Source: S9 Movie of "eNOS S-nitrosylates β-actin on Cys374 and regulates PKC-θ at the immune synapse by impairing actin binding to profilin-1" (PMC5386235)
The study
The authors use human CH7C17 Jurkat T cells and Raji B cells, which act as antigen-presenting cells (APCs) when pulsed with the superantigen SEB. They ask how nitric oxide, which can modify cysteines in proteins, affects actin and signalling at the immune synapse, the contact area between T cell and APC.

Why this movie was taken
It is one of a set comparing T cells that stably express different mCherry-tagged beta-actins. Here the actin is C374S, with cysteine 374 changed to serine; other movies show wild-type actin, with or without a nitric oxide donor, and a mutant with three other cysteines changed. Red is mCherry-beta-actin C374S, made only by the T cells; Raji APCs carry no red label. Panels, left to right: merge, bright field, red fluorescence. Live confocal imaging at 37°C, one frame every 15 s; the printed clock runs from 0 to 540 s. No scale bar is visible in the frames supplied.

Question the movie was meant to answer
How is C374S beta-actin distributed in a T cell before and during contact with an APC, and does it form any organised structures there?

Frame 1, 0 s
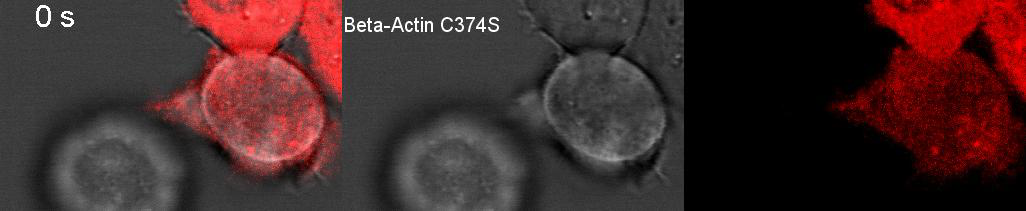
A T cell recognises antigen by building an immune synapse on an APC, and actin shapes that contact. In T cells generally, receptor signalling drives Arp2/3-dependent assembly of branched actin, which spreads the cell over its partner, often as a peripheral ring with inward flow and a cleared centre. SEB on the Raji cell triggers this by bridging MHC class II to the T cell receptor. Cysteine 374, near actin's C-terminus and its profilin-binding surface, is exposed and a main target of S-nitrosylation in other work (PMC3295738); serine there cannot be nitrosylated. The movie asks whether this mutant still organises. mCherry reports monomers and filaments together, alongside endogenous actin.

Labelled T cells are already crowded together: two strongly expressing cells press near a rounded body overlapping much weaker mCherry-actin. The dim signal extends past that body's outline into a tapering protrusion, so this may be a low-expressing T cell spread beneath or around a Raji cell, or simply a dim T cell lying partly out of focus. The separate, unlabelled round cell is probably an APC, and nothing labelled touches it. C374S actin is mostly diffuse with a few small foci. At the border with the bright T cell, intensity steps between cells without a distinct ring or band; the bright signal is not saturated, so a strong band should show, although a faint one could be lost beside it.

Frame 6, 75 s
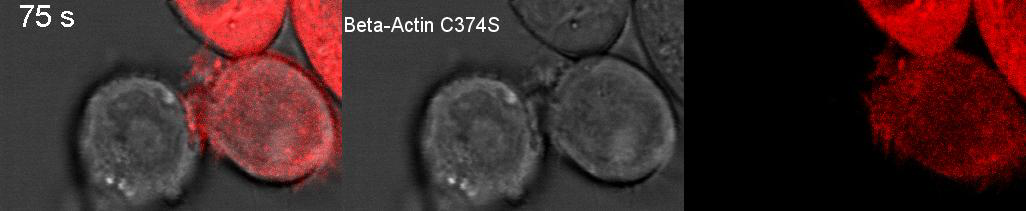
The unlabelled cell, presumably the Raji APC, comes up against the dim T cell, making this the first potential synapse in view. The APC covers most of the distance, trailing a blurred extension behind it at 45–60 s. Meanwhile the T cell's tapering protrusion shortens and broadens into a ragged, ruffling edge, and the two meet at about 60 s. Whether the APC crawls, drifts or is pulled cannot be told, and its early sharpening shows that it also shifted in focus.

C374S actin enters these thin projections, and a few slightly brighter patches lie along the touching edge at 75 s. No continuous band, ring or cleared centre has formed. The mutant may be joining the T cell's branched network, but monomer filling the ruffles would look similar. About 15 s of contact is also early to judge synapse organisation.

Signal now fills the rounded body and its fringe, favouring one low-expressing T cell over the earlier idea of a T cell spread around a Raji cell.

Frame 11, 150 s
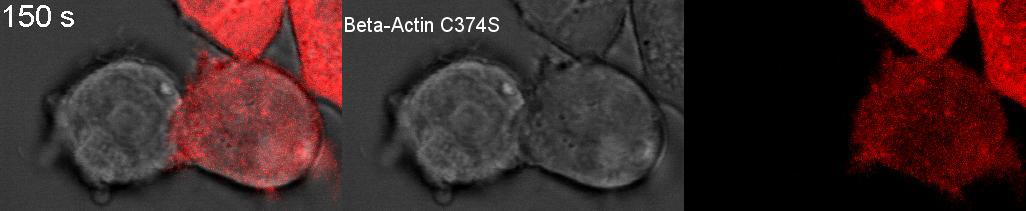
The T cell turns its ragged touching edge into a broad adhesive contact, as expected of early synapse spreading. Until about 105 s, fine projections bridge a gap to the APC. By 120 s a thin sheet carrying C374S actin overlaps the APC's margin, and by 135 s the gap has closed as the T cell body draws out toward its partner. Its opposite side also shifts toward the APC, leaving a labelled fringe behind, so the whole cell is probably being pulled in by its attached front. Meanwhile the APC pushes small protrusions from its free side, so its own cortex is active too.

C374S actin fills the spreading front but stays patchy. Brightening at one edge of the contact, clearest at 105 s, could be one side of a ring cut in cross-section, but no matching spot persists opposite. About 90 s after first touch, spreading has proceeded without a visible mutant-actin band. Endogenous actin may drive it, and this dim label could miss a weak structure.

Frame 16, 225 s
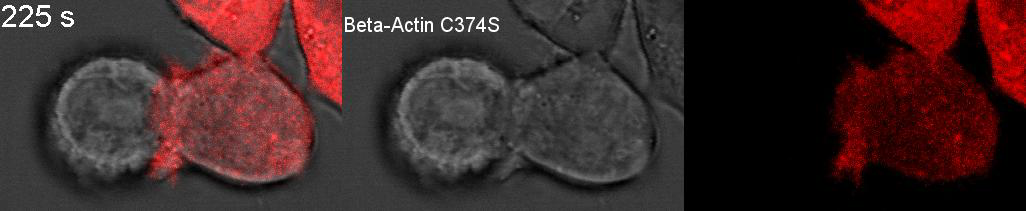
The T cell now spreads its contact past the touching line, sending a ragged lamella over or under the APC's margin. From about 180 s, C374S actin overlaps the APC border, and by 225 s the T cell body tapers into this attached front. The APC meanwhile withdraws its free-side protrusions and becomes rounder by about 210 s, then puts out a fresh fringe of ruffles along one side by 225 s. Its cortex is probably tightening and rebuilding, although a focus shift may contribute.

The main change in the mutant actin is at one edge of the contact. Signal thickens there from 195 s and forms a protruding foot by 225 s, with a smaller ragged patch at the opposite edge that is nearly as bright at its peak. These could be two sides of a peripheral ring, but both peak at only about 1.7 times the cell's median, little above foci in the cell body, and the signal between them is not reduced, so local ruffling fits better. C374S actin can evidently enrich in protrusions, by filament incorporation or simply thicker cytoplasm.

A labelled sheet beneath the T cell appears only at 210 s and cannot be assigned. The rear fringe is gone by 225 s, either retracted or belonging to a neighbour.

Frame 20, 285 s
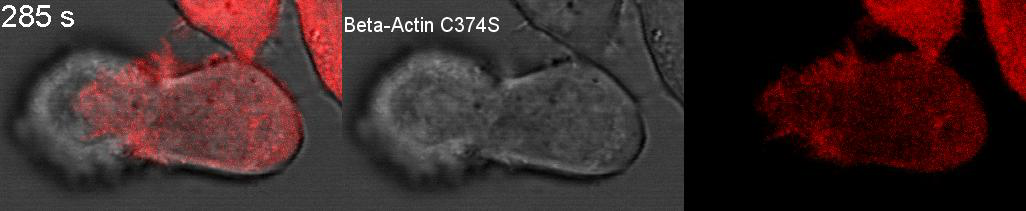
The T cell now drives a broad lamella across the APC, its fastest spreading so far and probably powered by branched-actin assembly at the front. At 240 s its edge still hugs the APC margin. A narrow tongue pushes out from mid-contact at 255 s, widens by 270 s, and by 285 s is a ragged, spiky sheet overlapping roughly half the APC. The T cell body elongates behind it, so cytoplasm probably follows the front. The APC shifts away and blurs while ruffling on its free side. It may be lifted as the T cell slides beneath it, though a focus change could exaggerate the overlap.

C374S actin enters the sheet and its spikes, so the mutation does not exclude it from protrusions. The bright foot loses its protruding shape after 270 s, but its edge stays enriched, and by 270–285 s both contact edges reach about twice the cell's median signal with a dimmer sheet between them. Paired bright edges are what a ring cut in section would show. Foci in the cell body are nearly as bright, however, and no continuous band closes around a clearly emptied centre.

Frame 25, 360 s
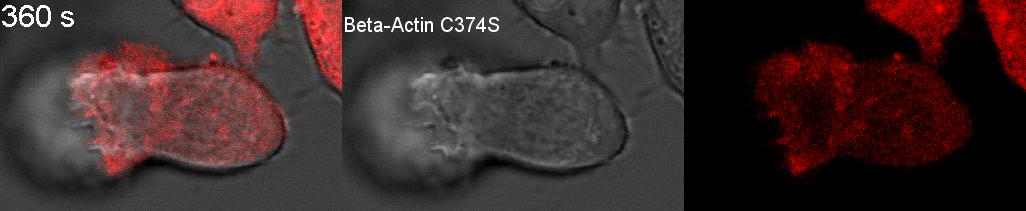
The T cell stops advancing and spreads sideways, turning its lamella from a tongue into a broad, scalloped fan. The front gains a little ground until about 315–330 s, then stalls and draws back slightly by 360 s. The edge that carried the earlier foot pushes out again as a lobe from 315 s, and a spiky projection at the other merges into a ruffled fringe. The cell's rear keeps moving toward the contact, stretching its junction with the bright neighbour into a stalk, so adhesion and contractility are probably pulling the body forward. From 330 s the lamella's edge sharpens while the APC blurs, supporting the idea that the T cell has slid beneath it, although a focus change alone is possible.

C374S actin now surrounds a dim interior at the base of the lamella, the first ring-like pattern in this contact. From 330 s signal is higher than this interior in every direction around it, and by 360 s the interior falls below half the cell's median. The two contact edges reach about twice the median, but the front and neck lie only slightly above it, so the border closes yet stays weak and uneven. An early ring with a cleared centre is possible; thin cytoplasm or an excluded organelle could also explain the dim area.

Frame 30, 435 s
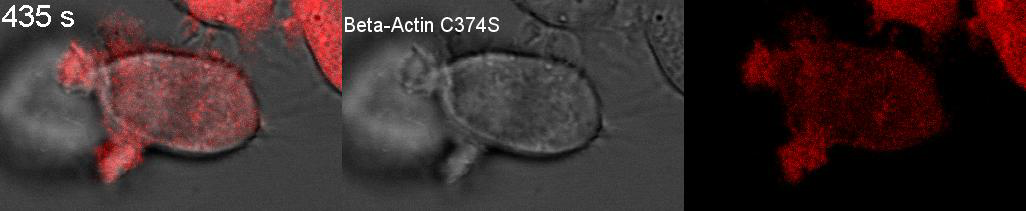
The T cell trades its broad lamella for a compact contact flanked by two actin-rich arms. The central sheet retracts, and by 375–390 s the cell body has bulged forward to a smooth front facing the APC, advancing much further than its rear, so cytoplasm has probably filled the former lamella, perhaps with some help from a focus shift. The rear follows and narrows to a small point, and the stalk to the bright neighbour thins and parts between about 375 and 405 s, with only fine projections touching at 420 s. From 405 s one contact edge grows a ruffled knob, while the spike at the other edge thickens into a blunt arm by 435 s. Both probably reflect local actin assembly and may grip the APC.

C374S actin still encloses the dim interior at 375 s, most strongly on the side toward the cell body. At 390 s this border opens toward the APC, and by 420 s the dim centre is gone, so the ring-like pattern lasted about a minute or less. By 435 s both arms exceed twice the cell's median, but no dim centre lies between them. They could be a ring in side view, though separate ruffles, with thickness adding signal, fit at least as well.

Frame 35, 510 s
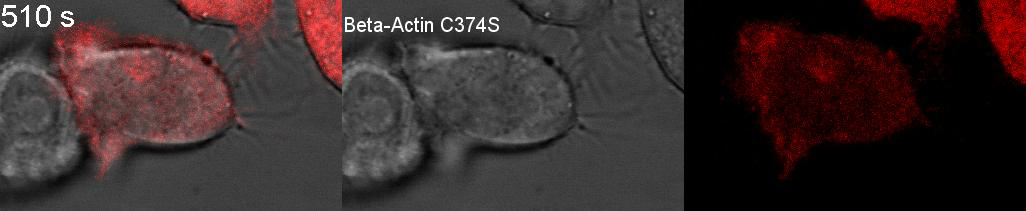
The T cell loses its two flanking arms and flattens its front against the APC. The knob stretches over the APC at 450 s, thins and breaks up by 465–480 s, and is gone by 495 s. Its actin is probably disassembled or drawn back into the labelled fringe that broadens behind it. The opposite arm dims and narrows to a spike by 510 s. The rear keeps advancing, now fully clear of the bright neighbour by 495 s, with thin strands behind it that are probably retraction fibres. From 480 s the APC sharpens into the T cell's focal plane, and the cells end up side by side, so it has probably settled back after being displaced in depth.

C374S actin is now spread along the contact side, strongest toward one end, as a broad, grainy zone without a crisp band. Loss of the arms without any return of an enclosed dim centre weakens the side-view ring reading and favours separate ruffles that turn over. The brighter patch inside the body at 510 s appears in one frame only and cannot be interpreted.

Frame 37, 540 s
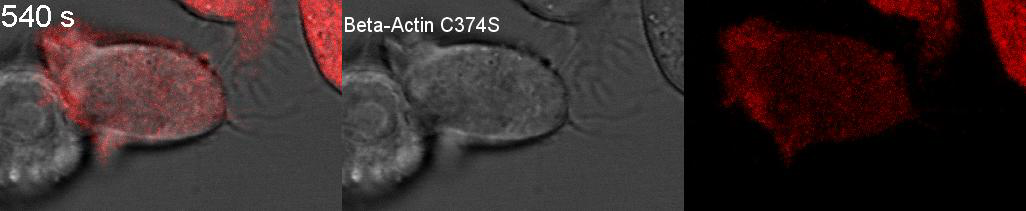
The T cell pushes new protrusions over the APC, so about eight minutes after first touch its contact is still being remodelled. By 525 s a ruffled lobe bulges forward at one contact edge and a small labelled tongue crosses the APC margin beside it. At 540 s both remain, though the lobe is less bright along its rim, while the spike at the opposite edge has shortened. The body creeps slightly further toward the APC, leaving its rear strand attached.

C374S actin first brightens around the lobe's rim, then at 540 s along the flank pressed against the APC. This shift probably reflects local assembly and turnover, although overlapping membrane could add signal. The internal patch seen at 510 s lingers faintly at 525 s and then fades.

Over the whole movie, mutant actin enters lamellae, spikes and contact-side ruffles, but its only ring-like pattern is the weak border of about 330–375 s, roughly 1.3–1.4 times the cell's median. In the wild-type movie of this set, a ring about three to four times the median encloses a cleared centre by 120 s after contact and lasts to the end at 420 s. C374S actin therefore seems to build a weaker, short-lived pattern, but one cell of each cannot prove that the mutation is the cause.

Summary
In T cells generally, receptor signalling at an APC drives branched-actin assembly that spreads the cell, while myosin contractility gathers it behind the contact. Here a low-expressing T cell, first pressed against brighter T cells, meets a presumed Raji APC at about 60 s and closes the gap by 135 s. It extends a lamella across roughly half the APC between 255 and 285 s. The lamella fans out, stalls by 330–345 s and retracts as the cell body bulges forward to the contact by 375–390 s. C374S actin collects at both contact edges from about 270 s and weakly encloses a dim interior at 330–375 s, a pattern lost by 420 s. Two actin-rich arms flank the contact at 435 s and are lost or thinned by 495–510 s. A new lobe and tongue form at 525–540 s, while the rear trails thin strands, probably retraction fibres. The contact therefore persists while its protrusions keep turning over, with endogenous actin probably contributing much of the force.

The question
Before contact (0 s), C374S actin is mostly diffuse, with a few foci and signal in a tapering protrusion. During contact it enters the lamella and spikes (285 s), briefly borders a dim centre (330–375 s), brightens in two flanking arms (435 s), and ends as a grainy, uneven zone on the contact side (540 s). The only ring-like stage lasts about a minute or less, and its border reaches just 1.3–1.4 times the cell's median signal. The wild-type movie shows what a clear ring looks like: about three to four times the median around an almost empty centre, from 120 s after contact to the end at 420 s. The movie with three other cysteines changed also shows a bright ring within about 100 s. So C374S actin forms at most a weak, transient ring here. Cell-body signal is similar in the wild-type and C374S movies, so dim label alone is a poor explanation, although settings may differ. The contact is also viewed at changing depth, and one cell per condition cannot fix blame on cysteine 374.

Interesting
1. A ring-like pattern forms late, then opens and gives way to arms and a new lobe. This could be a synapse that fails to stabilise, or normal variation. In the companion movie, wild-type actin loses its ring by 380 s after a nitric oxide donor is added at 240 s. C374S actin cannot be nitrosylated at this site, so a weak ring here would suggest that the cysteine itself helps filament assembly, but that is a guess. Scoring ring strength and lifetime in many cells of each type, with and without the donor, would test it.

2. The T cell separates from its bright neighbour while moving toward the APC: their junction stretches into a stalk, parts at about 375–405 s, is briefly touched by fine projections at 420 s and is fully clear by 495 s. Contact with the APC may polarise traction and override T cell–T cell adhesion, but the neighbour also draws back. I am confident of the separation and unsure of the cause. Raji cells without SEB and myosin II inhibition would test it.

3. The APC also changes, with surface protrusions at 150 s, ruffling at 225–285 s and bright granules or blebs at 540 s. It may respond mechanically or to signals from the T cell, but focus shifts make confidence low. Labelled Raji actin and membrane imaged in z-stacks, with SEB-free controls, would help.

